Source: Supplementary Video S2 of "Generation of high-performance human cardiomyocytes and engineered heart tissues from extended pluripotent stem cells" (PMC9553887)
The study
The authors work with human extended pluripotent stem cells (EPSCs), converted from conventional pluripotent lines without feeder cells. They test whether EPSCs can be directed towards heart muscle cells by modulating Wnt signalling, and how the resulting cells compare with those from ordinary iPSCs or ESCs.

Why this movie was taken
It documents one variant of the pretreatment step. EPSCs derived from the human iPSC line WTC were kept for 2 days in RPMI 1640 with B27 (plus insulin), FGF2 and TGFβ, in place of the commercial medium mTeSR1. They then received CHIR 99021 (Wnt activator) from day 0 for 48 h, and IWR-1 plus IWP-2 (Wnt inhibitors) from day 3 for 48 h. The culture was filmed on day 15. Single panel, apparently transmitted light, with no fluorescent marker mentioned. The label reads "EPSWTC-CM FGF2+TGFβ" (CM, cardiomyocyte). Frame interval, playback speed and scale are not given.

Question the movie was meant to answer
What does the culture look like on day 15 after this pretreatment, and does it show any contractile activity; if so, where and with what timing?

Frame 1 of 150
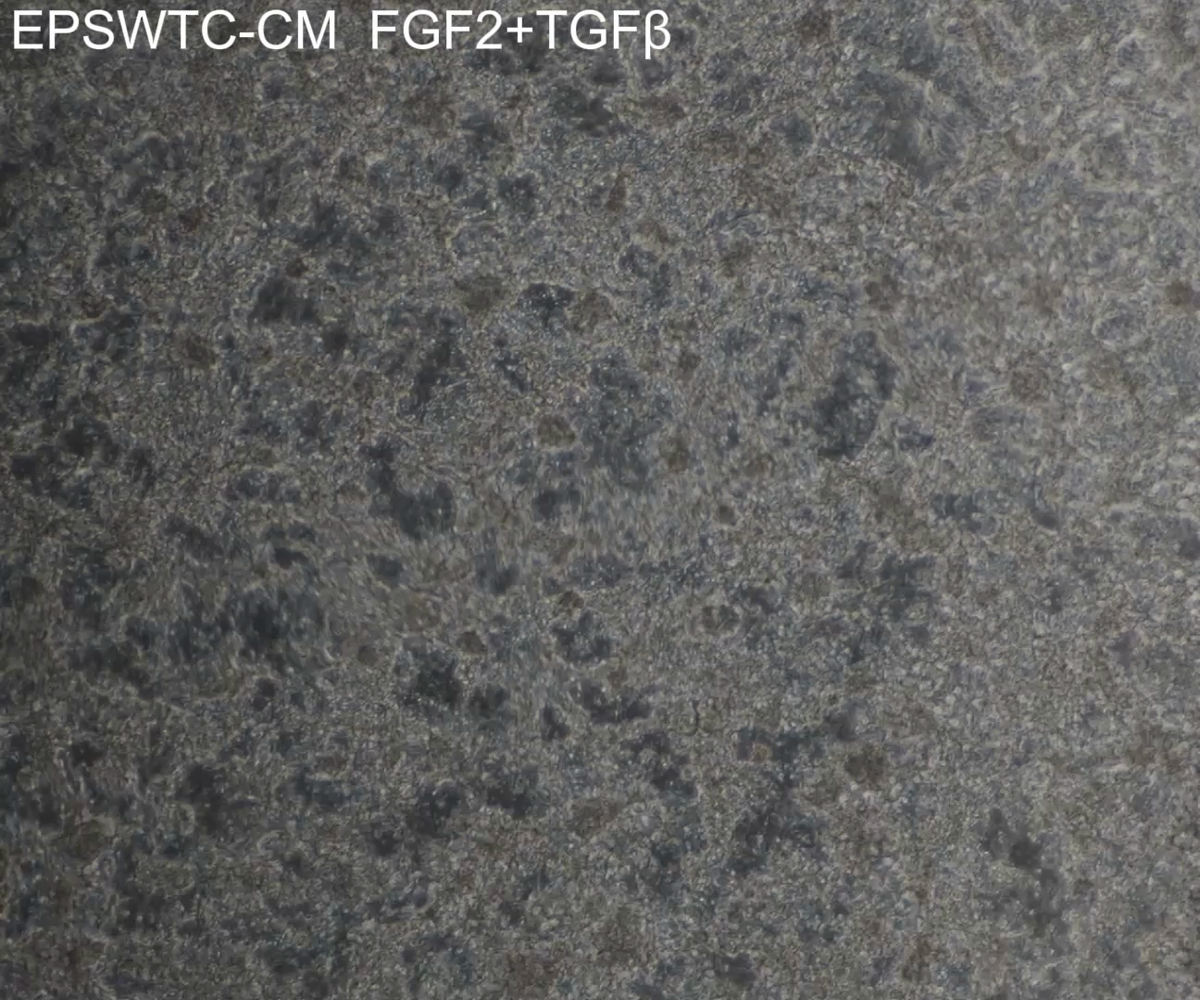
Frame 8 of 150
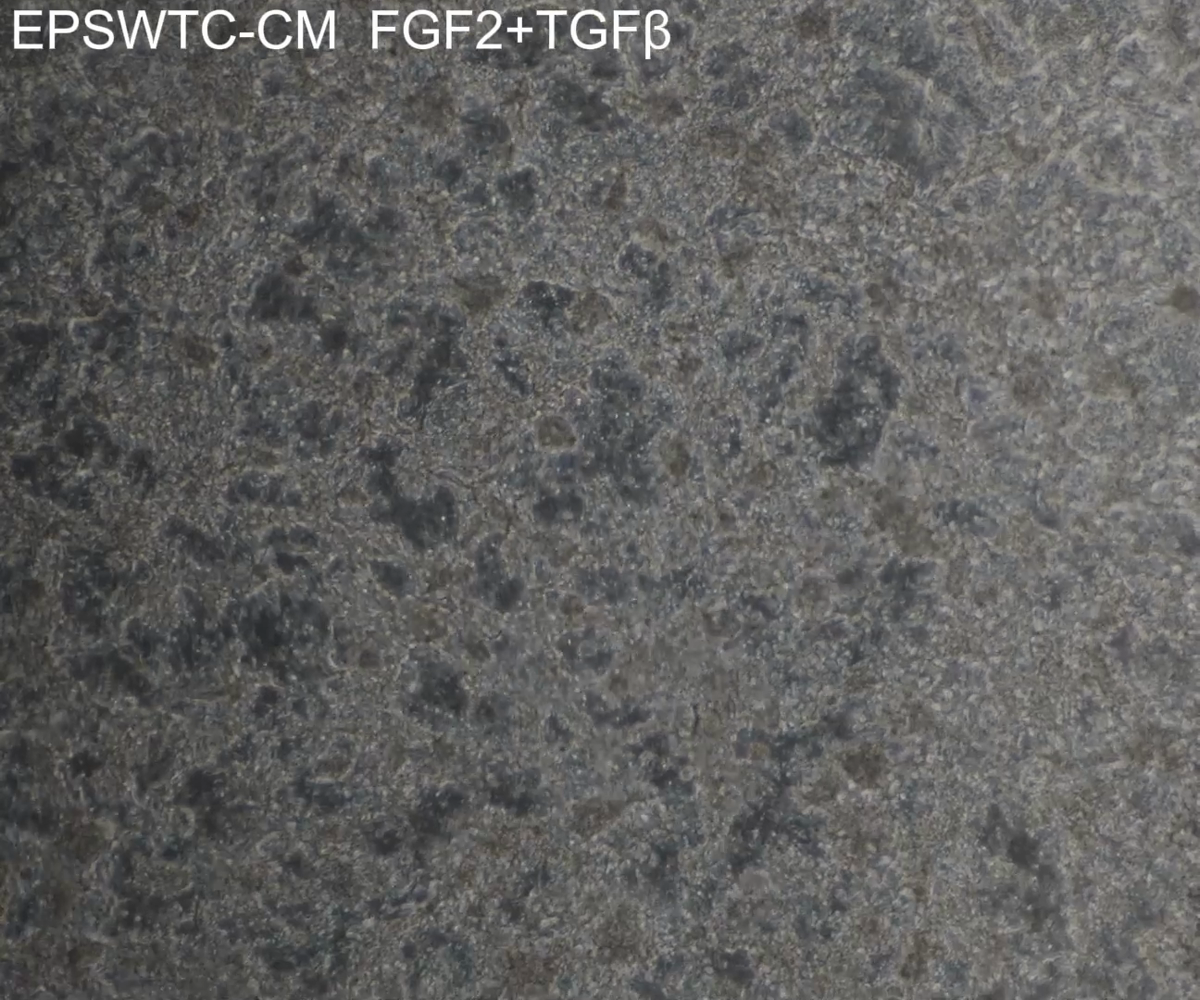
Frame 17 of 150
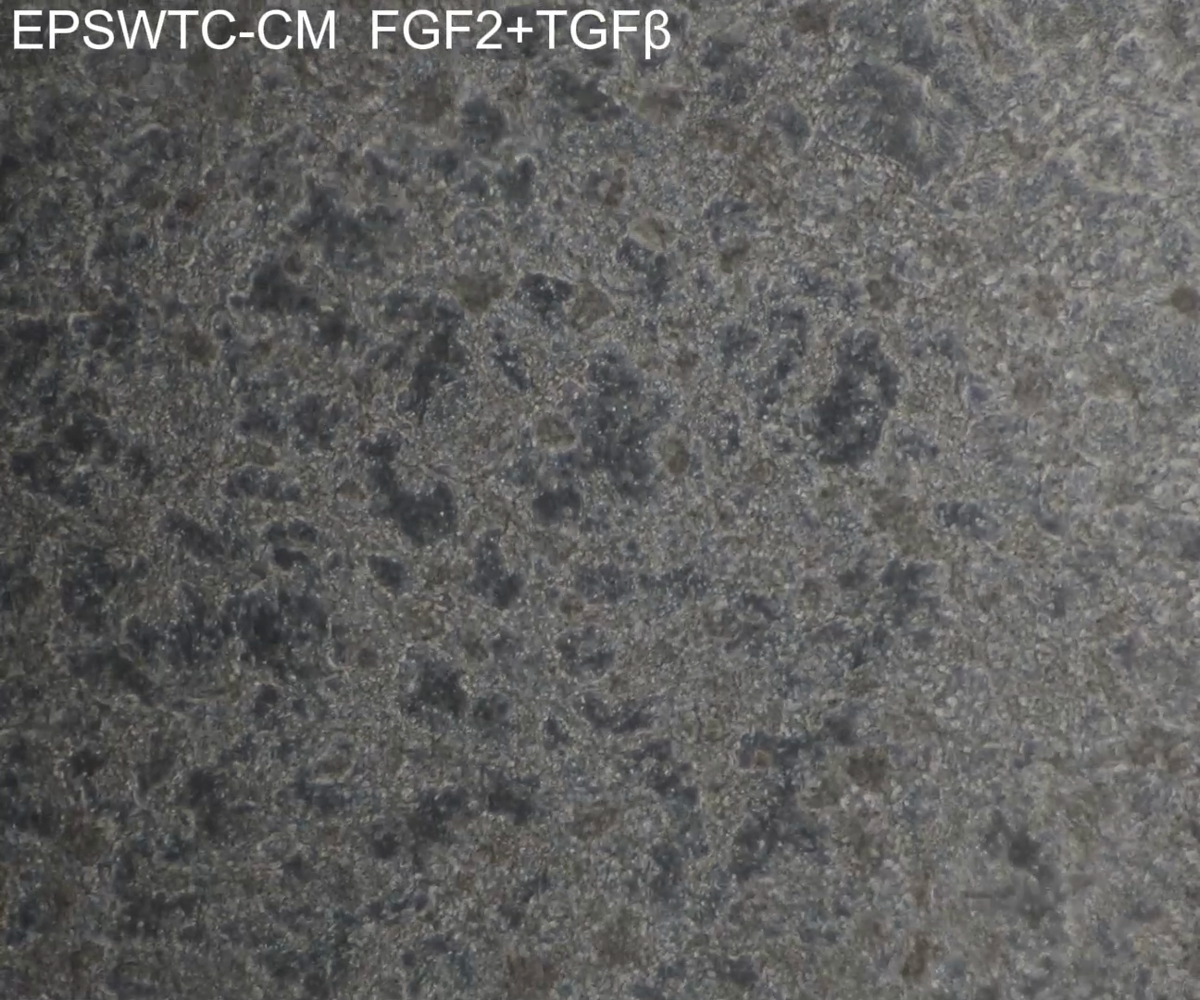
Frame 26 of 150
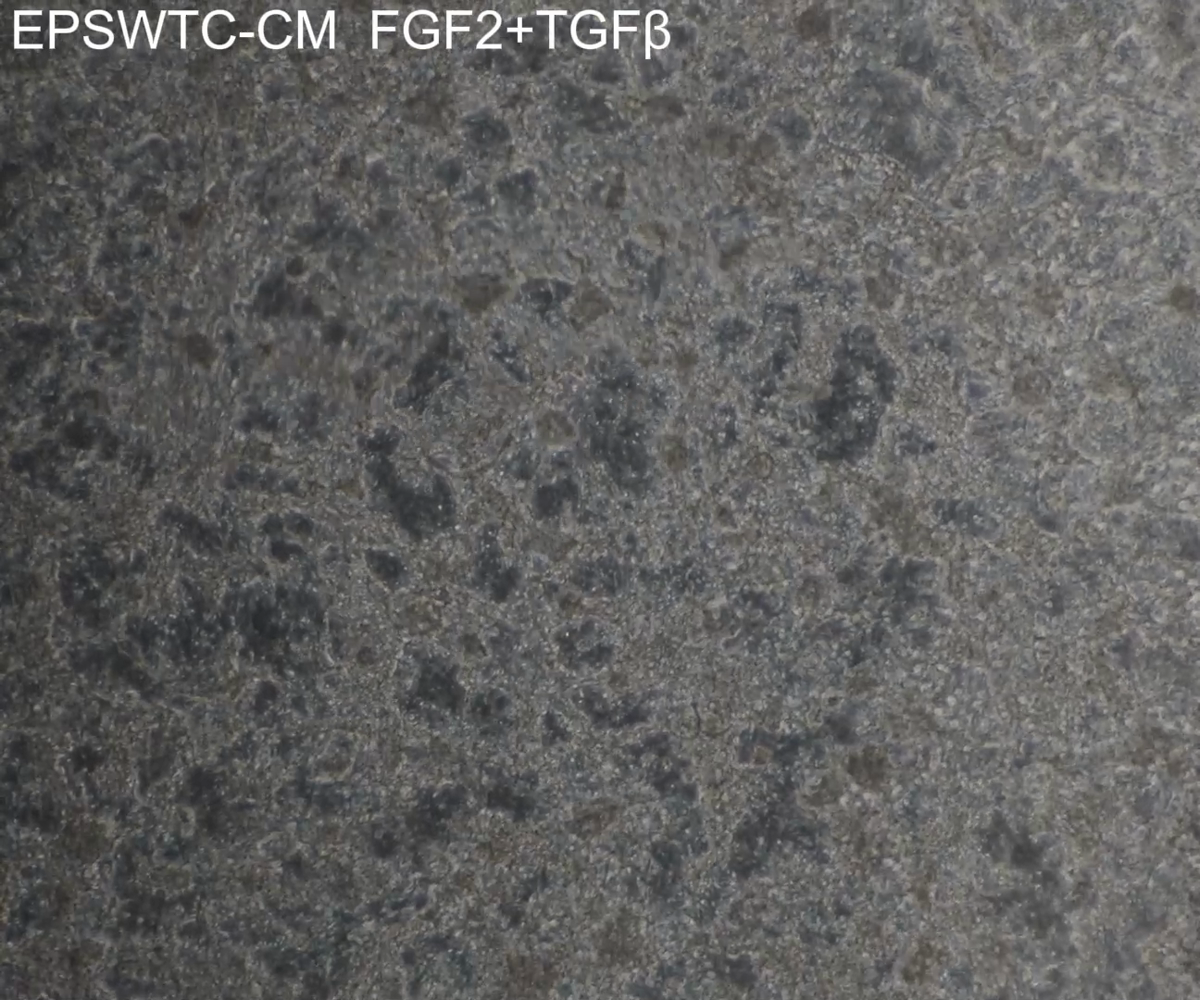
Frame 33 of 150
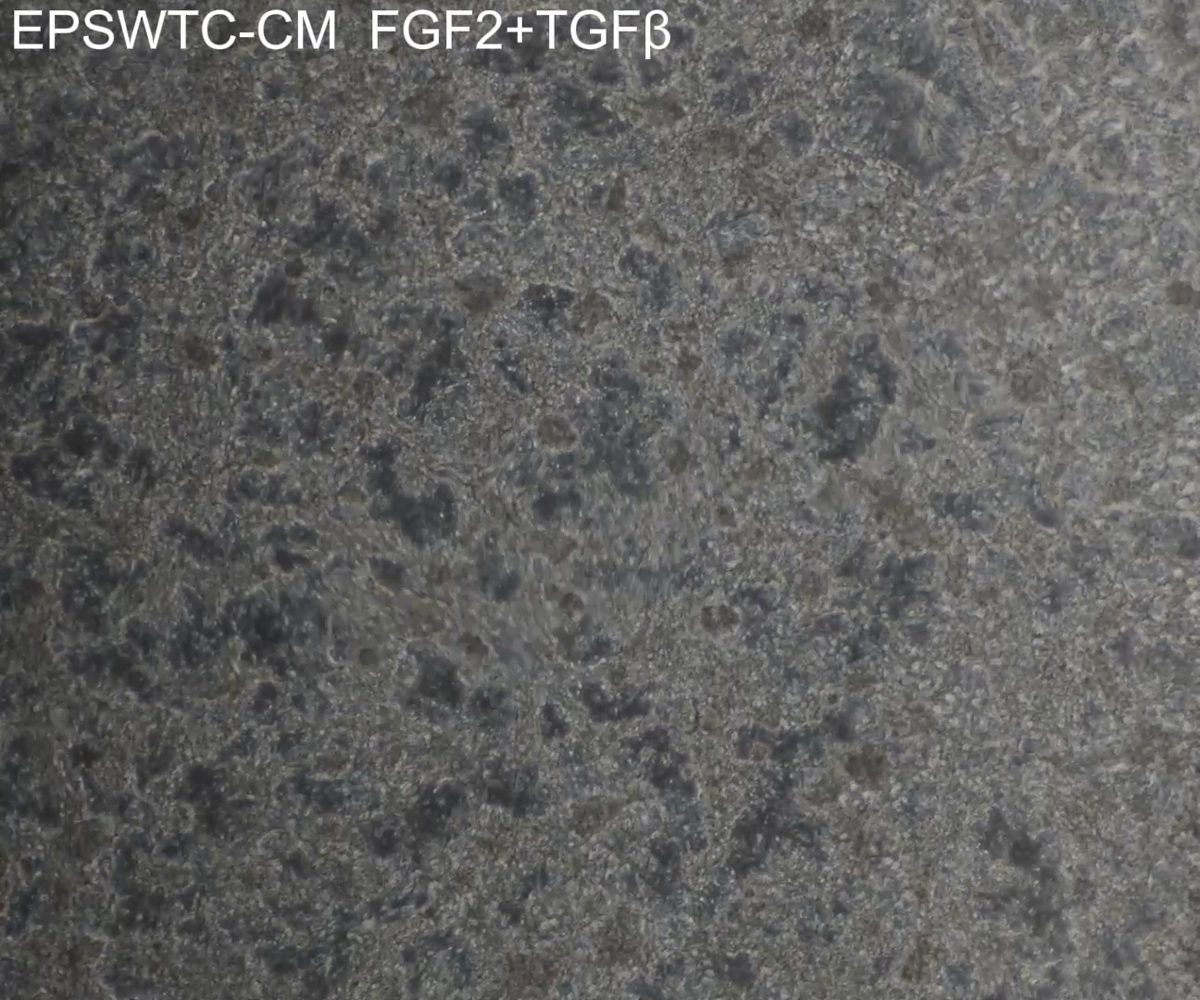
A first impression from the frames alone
Successive contraction fronts lie only about one field width apart, so the sheet never rests as a whole. Seen: each front needs about one beat (about 31 frames) to cross the field, advancing about 4% of field height per frame, and a new front enters as the old one leaves (near frames 17, 48, 79, 110 and 141). Established: well-coupled cardiomyocyte sheets usually conduct fast enough for a field of microscope size to contract almost at once. Inference: unless the field is very large or beating very fast, conduction is unusually slow. It would resemble the peristalsis-like wave of the early heart tube, before fast Na+ current and strong gap-junction coupling mature. Scale and frame rate are missing, so the absolute speed is unknown.

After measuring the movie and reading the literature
Beats crawl across heart-cell sheet unusually slowly
In one filmed sheet of lab-grown human heart muscle cells, each contraction travels as a wave that takes about one whole beat to cross a field about 1.6 by 1.3 mm, which suggests, without electrical proof, that the beat spreads several-fold slower than in engineered tissue from the same study.

First, what is missing: no voltage or calcium recording, no verified frame rate, and one scale-matched field. Everything about conduction below is inferred from motion.

Well-coupled heart muscle sheets usually contract almost at once across a microscope field. The first reader saw a front needing about a beat to cross. That is real, in 4 of 4 complete beats. Block tracking gives a period of 31 frames and a tilted plane of phase, with a wavelength of 1.1 field heights and an advance of 3.9% of height per frame; from upper left to lower right, timing shifts by 29 of 31 frames. Strain shows the same wave. About two thirds of blocks move at any moment, though spots pause briefly, and S1 and S3 give similar fractions.

Nearly half the frames are near-duplicates, and a rolling shutter could mimic a top-to-bottom wave. It does not explain this one: the front is oblique, the waveform twitch-like, and S1's wave runs mainly sideways.

The reader lacked a scale. Supplementary Fig. S1h supplies it: the same dark patches, with a 200 um bar. The field is about 1.6 x 1.3 mm and the wavelength about 1.5 mm, whatever the playback speed. At an assumed 30 frames/s the wave travels about 1.4 mm/s; below the 4 Hz that the paper's tissues could follow, under about 6 mm/s. Those tissues conduct at about 2.5 cm/s. Published hiPSC-CM monolayers reach about 10 cm/s, and 2.4 cm/s without the main sodium channel. In a region of almost this size, others mapped isochrones 1 ms apart and synchronous motion. "Unusually slow" is therefore supported for this sheet, as inference.

The main rival is graded contraction delay over fast conduction: contraction order need not follow electrical order. A smooth delay of nearly a whole beat is hard to obtain this way, but is not excluded. Low coupling can slow such cells; coupling, sodium current and temperature were not measured. The heart-tube likeness is analogy.

Among 2 comparable movies, S1, with the other pretreatment, has a similar pixel wavelength (about 1,080 px), though its two motion axes disagree and its scale is uncalibrated. S3 shows a broken pattern. So FGF2+TGFbeta is probably not required, but this is no general rule. The paper uses the movie only for cardiomyocyte yield and reports conduction only in engineered tissue.

Verdict: observation confirmed; slow conduction likely; mechanism untested; a known kind with an unusually low value. Mapping unpassaged sheets would settle it.

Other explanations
1. Fast electrical conduction with graded excitation-contraction delay (12%). For: PMC7511828 reports contraction order not following electrical order in hiPSC-CM sheets. Against: the delay would have to grade smoothly over almost a whole beat (29 of 31 frames measured) across the field. Not excluded without optical mapping.
2. Passive tugging by a contracting region outside the field (5%). Against: elastic pull would move the field nearly together, not with a steady phase gradient of about one cycle. Strain alone does not exclude passive stretch.
3. Rolling-shutter aliasing of vibration, which could give about one cycle per frame height (3%). Against: front tilted by 0.40 cycles across the width, asymmetric waveform, travelling strain, and S1's wave running mainly sideways.
4. Ordinary conduction in a centimetre-wide field, the reader's refutation test (3%). Against: the matched 200 um bar. Even if that bar understated scale 2.5-fold, wavelength would be about 3.7 mm and speed at 3.75 Hz about 14 mm/s, below the EHT value.
Not alternatives to slow spread: re-entry versus a pacemaker as the source outside the field cannot be told apart; cooling during filming may contribute. Both untested.

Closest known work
Nearest: PMC8387439 (opened passages): hiPSC-CM monolayers conduct at about 10.5 cm/s at 1 Hz, and 2.4 cm/s without NaV1.5. Same: slow spread in an immature human sheet. Differs: electrical/Ca2+ mapping, paced, faster than the bound here.
PMC7511828 (opened passages): motion vectors plus electrodes in hiPSC-CM sheets, region 1,365 um square, close to this field. Excitation isochrones 1 ms apart, synchronous movement, regional contraction delays. Same method; opposite outcome.
PMC4585316 (opened passages): pure mouse stem-cell-derived strands 5.5 cm/s, modelled with very low coupling. Same kind, faster.
PMC9299844 (opened passages): rigid substrate makes hiPSC-CM sheet contraction multiphasic and variable; start-time spread tens of ms, far below a beat.
PMC7210299 (opened passages): activation mapping of differentiating hiPSC-CM around days 10-15 and later; velocities are plotted and not available to me as text, so a match there is not excluded.
PMC7070090, PMC7031392 (not opened): circulating waves in hiPSC-CM rings. PMC6895104 (not opened): image-correlation measures of propagation in beating sheets.
Left as new: only the size of the slowing, a contraction wavelength of about 1.5 mm in one unpassaged day-15 sheet.

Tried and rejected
Rolling-shutter or row-wise artefact; drift (no accumulating shift: correlation 0.94 at lag 93); exact looping (0.94-0.96 between beats, not identical frames); shuffled-time null. Brightness flicker is under 1 grey level. Sub-frame front timing was not attempted because of duplicated frames. S3 could not be summarised by one wave. S4 bundles were not used for conduction speed. A search for embryonic heart-tube conduction values gave nothing usable, so that comparison has no number behind it.

